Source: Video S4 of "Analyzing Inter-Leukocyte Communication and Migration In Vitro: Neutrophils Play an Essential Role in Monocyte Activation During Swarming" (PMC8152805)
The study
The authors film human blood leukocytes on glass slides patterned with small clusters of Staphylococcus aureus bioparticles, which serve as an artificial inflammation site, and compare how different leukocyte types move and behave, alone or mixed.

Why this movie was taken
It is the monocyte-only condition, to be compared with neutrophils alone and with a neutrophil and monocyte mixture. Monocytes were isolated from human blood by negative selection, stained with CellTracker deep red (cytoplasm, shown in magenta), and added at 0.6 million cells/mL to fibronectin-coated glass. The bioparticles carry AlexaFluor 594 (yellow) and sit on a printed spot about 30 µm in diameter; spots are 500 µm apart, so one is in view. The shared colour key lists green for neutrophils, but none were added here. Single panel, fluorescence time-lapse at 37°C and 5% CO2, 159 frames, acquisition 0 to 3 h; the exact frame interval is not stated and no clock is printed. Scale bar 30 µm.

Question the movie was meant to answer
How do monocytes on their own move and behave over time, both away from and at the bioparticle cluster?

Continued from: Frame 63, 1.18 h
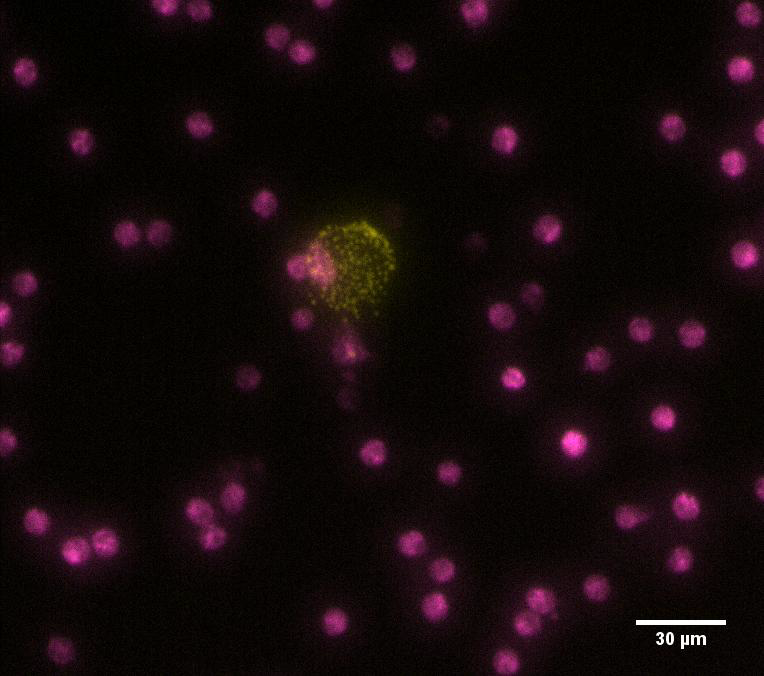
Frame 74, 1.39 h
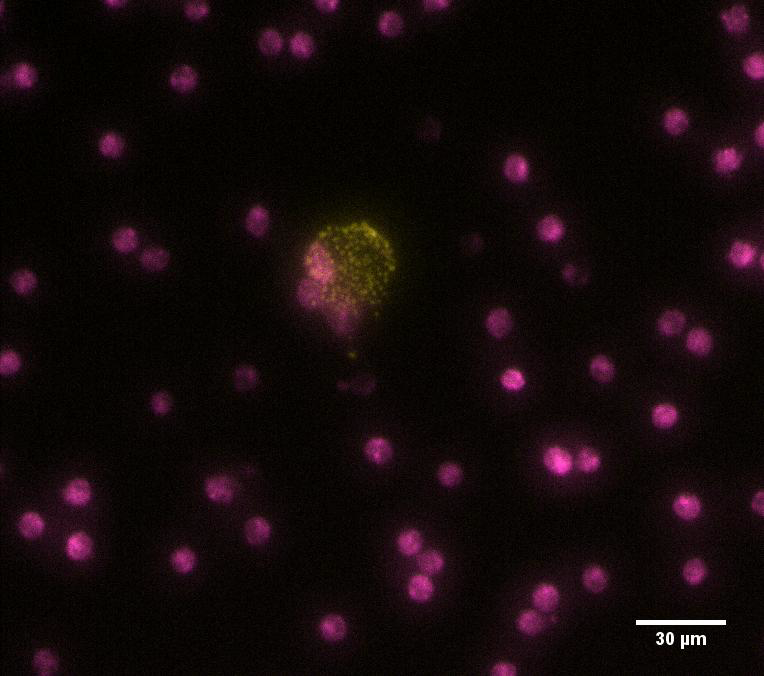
All three monocytes that reached the target now lie against one another, flattened along one side of the cluster. The third moves about 11 µm onto the rim, mostly within the first couple of minutes, leaving its stray bioparticle behind. That corrects my last note: any binding to that particle was brief, and it was not engulfed. The second arrival, nearly round for half an hour, turns dim and diffuse in the last few minutes and slides into the gap between the other two. It is probably spreading through integrins and phagocytic receptors, perhaps prompted by its new neighbour. The bioparticles beneath the newly arrived cells, unchanged until they were covered, have already lost about a quarter of their contrast; overlap may contribute, but the same fall under the first cell began only after it had lain there for several minutes.

All three arrivals have stayed, so capture on contact may matter more than long-range attraction for typical monocytes. In contrast, the small round cell leaves, ending about 60 µm from the rim, which weakens the short-range cue I inferred from its approach. At the lower right, the teardrop-shaped monocyte rounds up, takes a curved path and stops against a bright neighbour, while the lower-left trio disperses.

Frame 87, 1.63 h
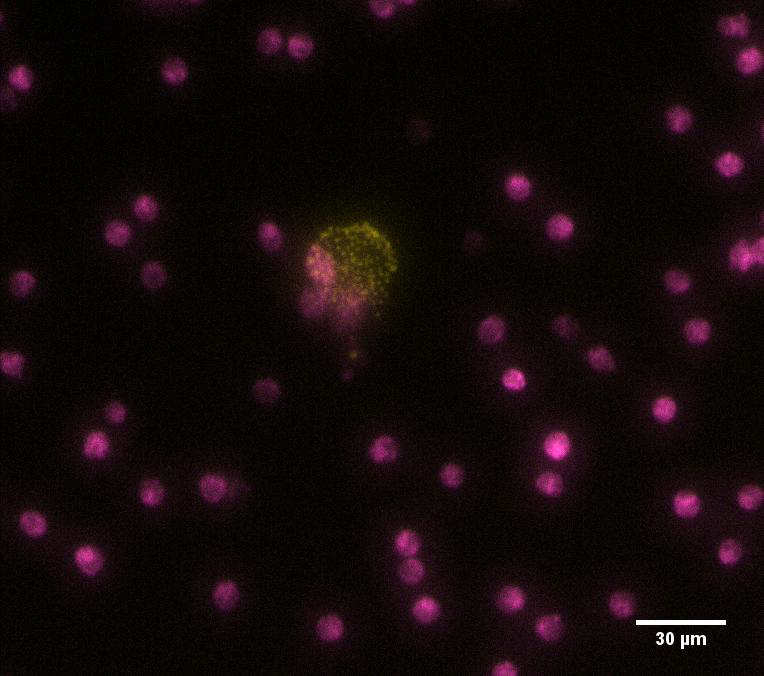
The three monocytes on the target have consolidated, and a fourth cell has settled on the stray bioparticle outside it. The third arrival moves a few micrometres deeper and its CellTracker footprint grows broader and more diffuse, as expected if integrins and phagocytic receptors are spreading it over particles. None of the three lets go, which supports capture on contact. The particle pattern beneath them is now about a third weaker than in the uncovered part, consistent with rearrangement or uptake.

The fourth is a dim cell that creeps about 12 µm inward and stops over the stray bioparticle, roughly 13 µm from the rim, at about 1.5 h. Its signal then thins to a faint disc around the particle, probably because it flattens there, although loss of focus could look similar. The small body beside it is separate and was already there early in the movie. To the left, another monocyte hovers, then comes about 6 µm closer in the last few minutes and elongates.

This leaves room for a short-range cue, but not a field-wide one: a monocyte from the upper left travels about 24 µm, broadly inward, while one below covers a similar distance outward. At the lower right, one leaves its bright neighbour, reaches about 30 µm away, then returns, again active but unguided exploration.

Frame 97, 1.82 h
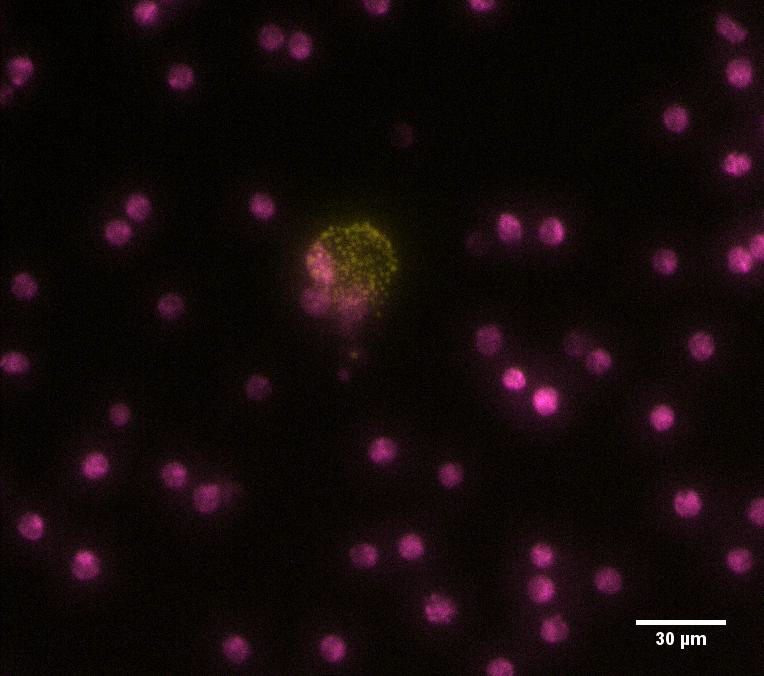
The monocyte group on the target holds but does not grow. The three arrivals keep their places, so stable adhesion still fits. The second becomes rounder and more sharply outlined, probably a partial loosening of its spread state, although a small focus change could look similar. The particle pattern beneath the group remains faded, about 35% below uncovered particles. The dim fourth cell stays as a faint disc over the stray bioparticle, which has begun to dim beneath it while uncovered particles have not dimmed comparably; uptake, lifting out of focus or partial loss could each explain that.

The left-hand neighbour that had elongated and come closer rounds up within a couple of minutes and ends about 7 µm farther out, so that approach was not commitment.

At the lower right, a touching pair separates. The bright partner climbs steadily about 15 µm to another bright monocyte, while the other travels about 24 µm the opposite way. A third pair member leaves a stationary partner below the cluster. Contact between monocytes is thus mostly brief and reversible. Near the lower edge, a couple of monocytes have turned from smooth to knobbly, the first surface blebs or ruffles among free cells.

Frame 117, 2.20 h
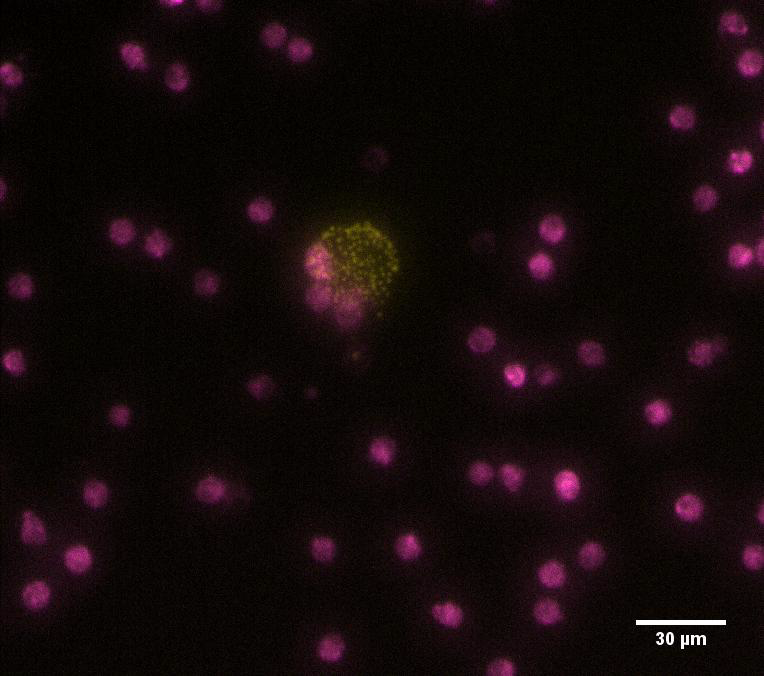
The three monocytes on the target stay attached, but two now look less spread. The second remains rounded, and the third draws its diffuse CellTracker footprint into a clearer, more compact outline at the rim. That probably reflects partial retraction rather than release, though focus could contribute. Some large bioparticle clumps under the first cell stay bright, yet the finer pattern under the group stays about 40% weaker than uncovered particles. The stray bioparticle has dimmed to about half its starting brightness under the dim fourth cell, a loss uncovered particles do not share; uptake is likely enough to consider but not proven. The small body beyond it shifts about 11 µm within some two minutes and then stays put, so it is loose, probably a fragment.

Approaches and departures still balance. A dim cell above the cluster closes about 10 µm and then stalls; one at the left comes some 13 µm nearer. A lower-right monocyte travels nearly 40 µm inward, then stops beside a neighbour. In contrast, one at the lower left covers about 47 µm outward, and a bright cell leaves its partner by about 28 µm. This favours exploration over a field-wide gradient. Several free monocytes at the lower right are now knobbly, and one at the far right is ragged on one side.

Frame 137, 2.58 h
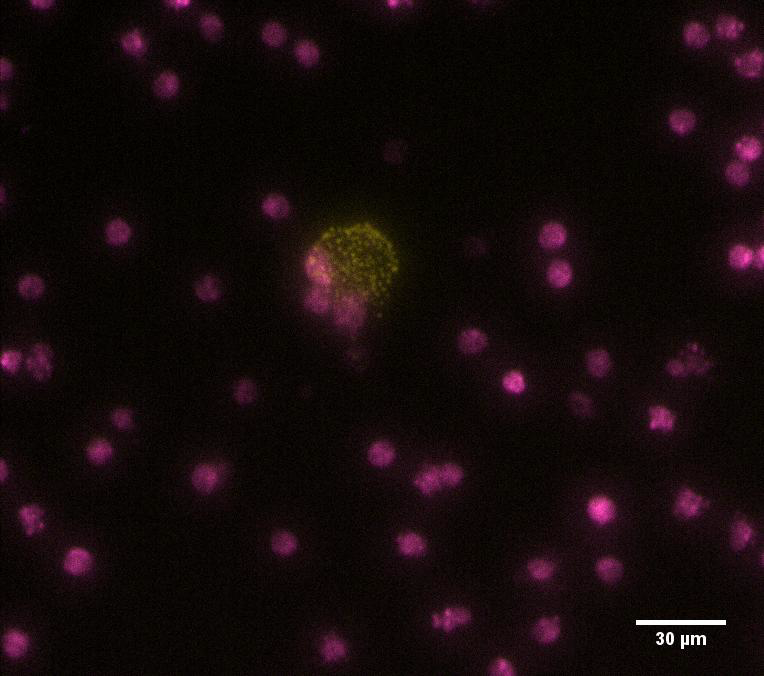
Surface lobing is spreading among monocytes away from the target, and some are losing their integrity, possibly through apoptosis. The one at the far right with a ragged side breaks within minutes into a compact remnant and a loose cluster of small CellTracker-bearing bodies about 16 µm wide. At least two others, to the lower right and below the cluster, turn from smooth to knobbly, as expected if actomyosin contraction drives membrane blebs; roughly one isolated cell in six now has an irregular outline, against a few per cent in the first hour. Blood monocytes readily die in culture without survival factors; phototoxicity is another possibility, and milder lobing could be active ruffling. No death marker is present.

Movement continues: a left-hand monocyte leaves its partner and travels nearly 50 µm outward in about 11 minutes, becoming dim and lobed beside another. Below right of the cluster, one cell swings around its neighbour and they stay in contact, unlike most earlier encounters.

The three captured monocytes remain attached and do not fragment, and the dim fourth cell stays over the stray bioparticle, now down to about a third of its starting brightness. The particle pattern beneath the group is about half as strong as in the uncovered part, so these cells do more than hold on, although engulfment is not directly seen.

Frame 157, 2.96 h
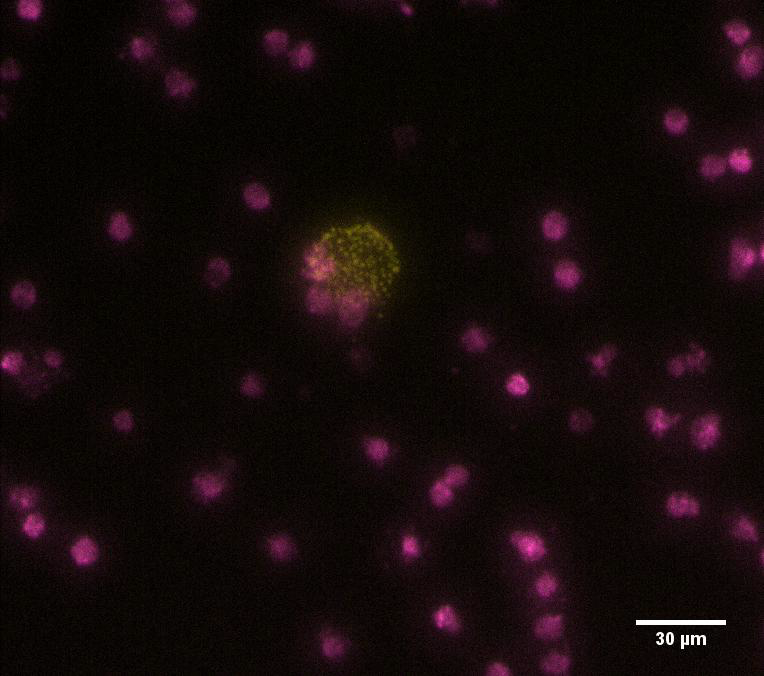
Monocytes away from the target are increasingly lobed, about a quarter of isolated cells, with two different outcomes. A bright, smooth monocyte at the lower right turns knobbly, then travels about 30 µm in roughly eight minutes, while the knobbly member of the pair below the cluster becomes smooth again. Reversible lobing with movement suggests blebs or ruffles driven by cortical actomyosin, perhaps in activated or stressed cells. Breakdown still occurs: at the far left, the monocyte that had just migrated nearly 50 µm while becoming lobed loosens within about twenty minutes into a compact remnant and dim CellTracker-bearing bodies, probably apoptotic. Movement therefore does not guarantee survival. A dim cell to the right of the cluster becomes small and irregular.

The three captured monocytes hold on, though the first looks more lobed. No further cell joins, and the dim fourth stays over its stray bioparticle. The particle pattern beneath the captured cells remains at about half the strength of uncovered particles, and a lower-left monocyte leaves its partner outward by about 30 µm. After nearly three hours, local exploration with retention on contact remains the best reading; the particle loss beneath cells makes some uptake or removal plausible, while field-wide chemotaxis remains unsupported.

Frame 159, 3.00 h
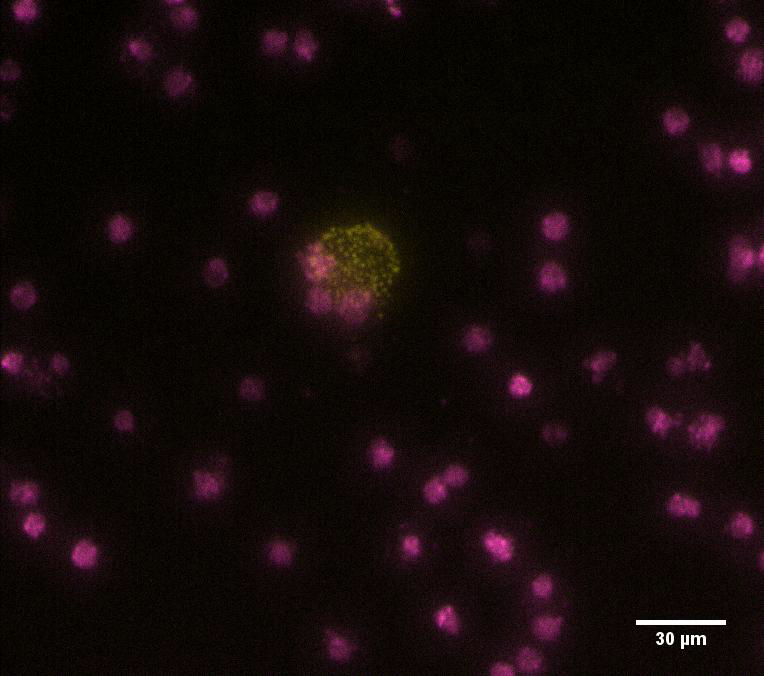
The monocytes end as they have behaved throughout: searching locally, with the three on the target still held and no other joining them. In the last two to three minutes the third arrival looks slightly more compact, while the first keeps an uneven outer edge. This fits small cortical adjustments in adherent cells. The bioparticles beneath them remain at about half their early contrast while uncovered ones are unchanged, and the dim fourth cell still lies as a faint disc over the stray, much dimmed bioparticle.

The bright, lobed monocyte at the lower right crawls about 10 µm past a nearly stationary neighbour and stays knobbly, further evidence that lobing and movement coexist. A dim cell and one near the lower edge also shift about 9–10 µm in a broadly similar direction. Weak drift could contribute, but nearby cells stay put or move the other way.

Farther right, one knobbly cell looks more ragged and its neighbour's side lobe looks nearly detached, probably blebbing or early breakdown; death is unproven. Over three hours, monocytes alone yielded three stable captures on the cluster and one on a stray particle, all from nearby cells, without field-wide recruitment. Local particle loss is visible, but engulfment is not.

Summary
Monocytes normally leave the blood, grip matrix through integrins, crawl by actin-driven protrusion and bind microbes through phagocytic receptors. Here they began round and unpolarised (0 h), then explored the fibronectin unevenly: most hardly moved at first, while others travelled tens of micrometres in mixed directions, with frequent reversals and brief contacts with neighbours. Early passive drift may have contributed. One nearby monocyte reached the bioparticles at 0.34 h and had probably spread among them by 0.47 h. Its neighbour joined at 0.91 h. A third crossed a stray bioparticle at 1.18 h and was on the cluster by 1.39 h. All three stayed to 3 h, probably held by phagocytic receptors and integrins, although two became more compact after spreading. A dim fourth cell settled on the stray bioparticle at about 1.5 h and stayed there. Bioparticles faded beneath these cells but not elsewhere. From about 1.8 h a few free monocytes became knobbly, rising to about a quarter by 2.9 h. Some recovered smooth outlines or kept moving, while a few fragmented, probably through apoptosis.

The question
Away from the cluster, monocytes explore locally without lasting direction; their average movement toward or away from the target was not distinguishable from zero at any distance. At the cluster, the few that arrive stay (0.47, 0.91, 1.63 and 3.00 h). This favours retention on contact over recruitment. A weak short-range cue cannot be excluded, because all captures began nearby and few cells passed close. Retention is not universal: one small elongated cell touched the rim at 0.95 h and withdrew. Under the captured cells the particle pattern fell to about half its early contrast by 3 h while uncovered particles kept theirs, and the stray bioparticle fell to about a third. Bleaching alone cannot explain this; uptake, rearrangement, lifting or masking could, so engulfment is likely but unproven. In the companion movies, by 3 h neutrophil signal covers about two thirds, and monocyte signal in the mixture about half, of the area within 30 µm of the target's centre, against about one seventh here (signal overlap makes the mixture value approximate).

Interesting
First, the captured monocytes did not fragment while some free cells did. Bacterial sensing, for example through TLR2, may promote survival. Confidence is low with three cells, and the first captured cell also became somewhat lobed. Annexin V and a membrane-impermeant DNA dye, with TLR2 blockade, blank spots and reduced illumination, would test this against phototoxicity.

Second, the three captured cells lie side by side along one part of the cluster, leaving much of it unoccupied. Early arrivals may retain later ones through adhesion or local chemokines. The arrangement is clear; the cause is uncertain, since starting positions could explain it. Many replicate spots, β2-integrin blockade and CCR2 inhibition would help.

Third, one small, elongated cell moved at about 7–11 µm/min, approached the target repeatedly, touched it and left. I am confident it behaved differently, but not of its identity: lymphocyte, neutrophil or polarised monocyte. Live labelling for CD14, CD3 and CD66b would identify it and show whether contaminants influence a "monocyte-only" assay.

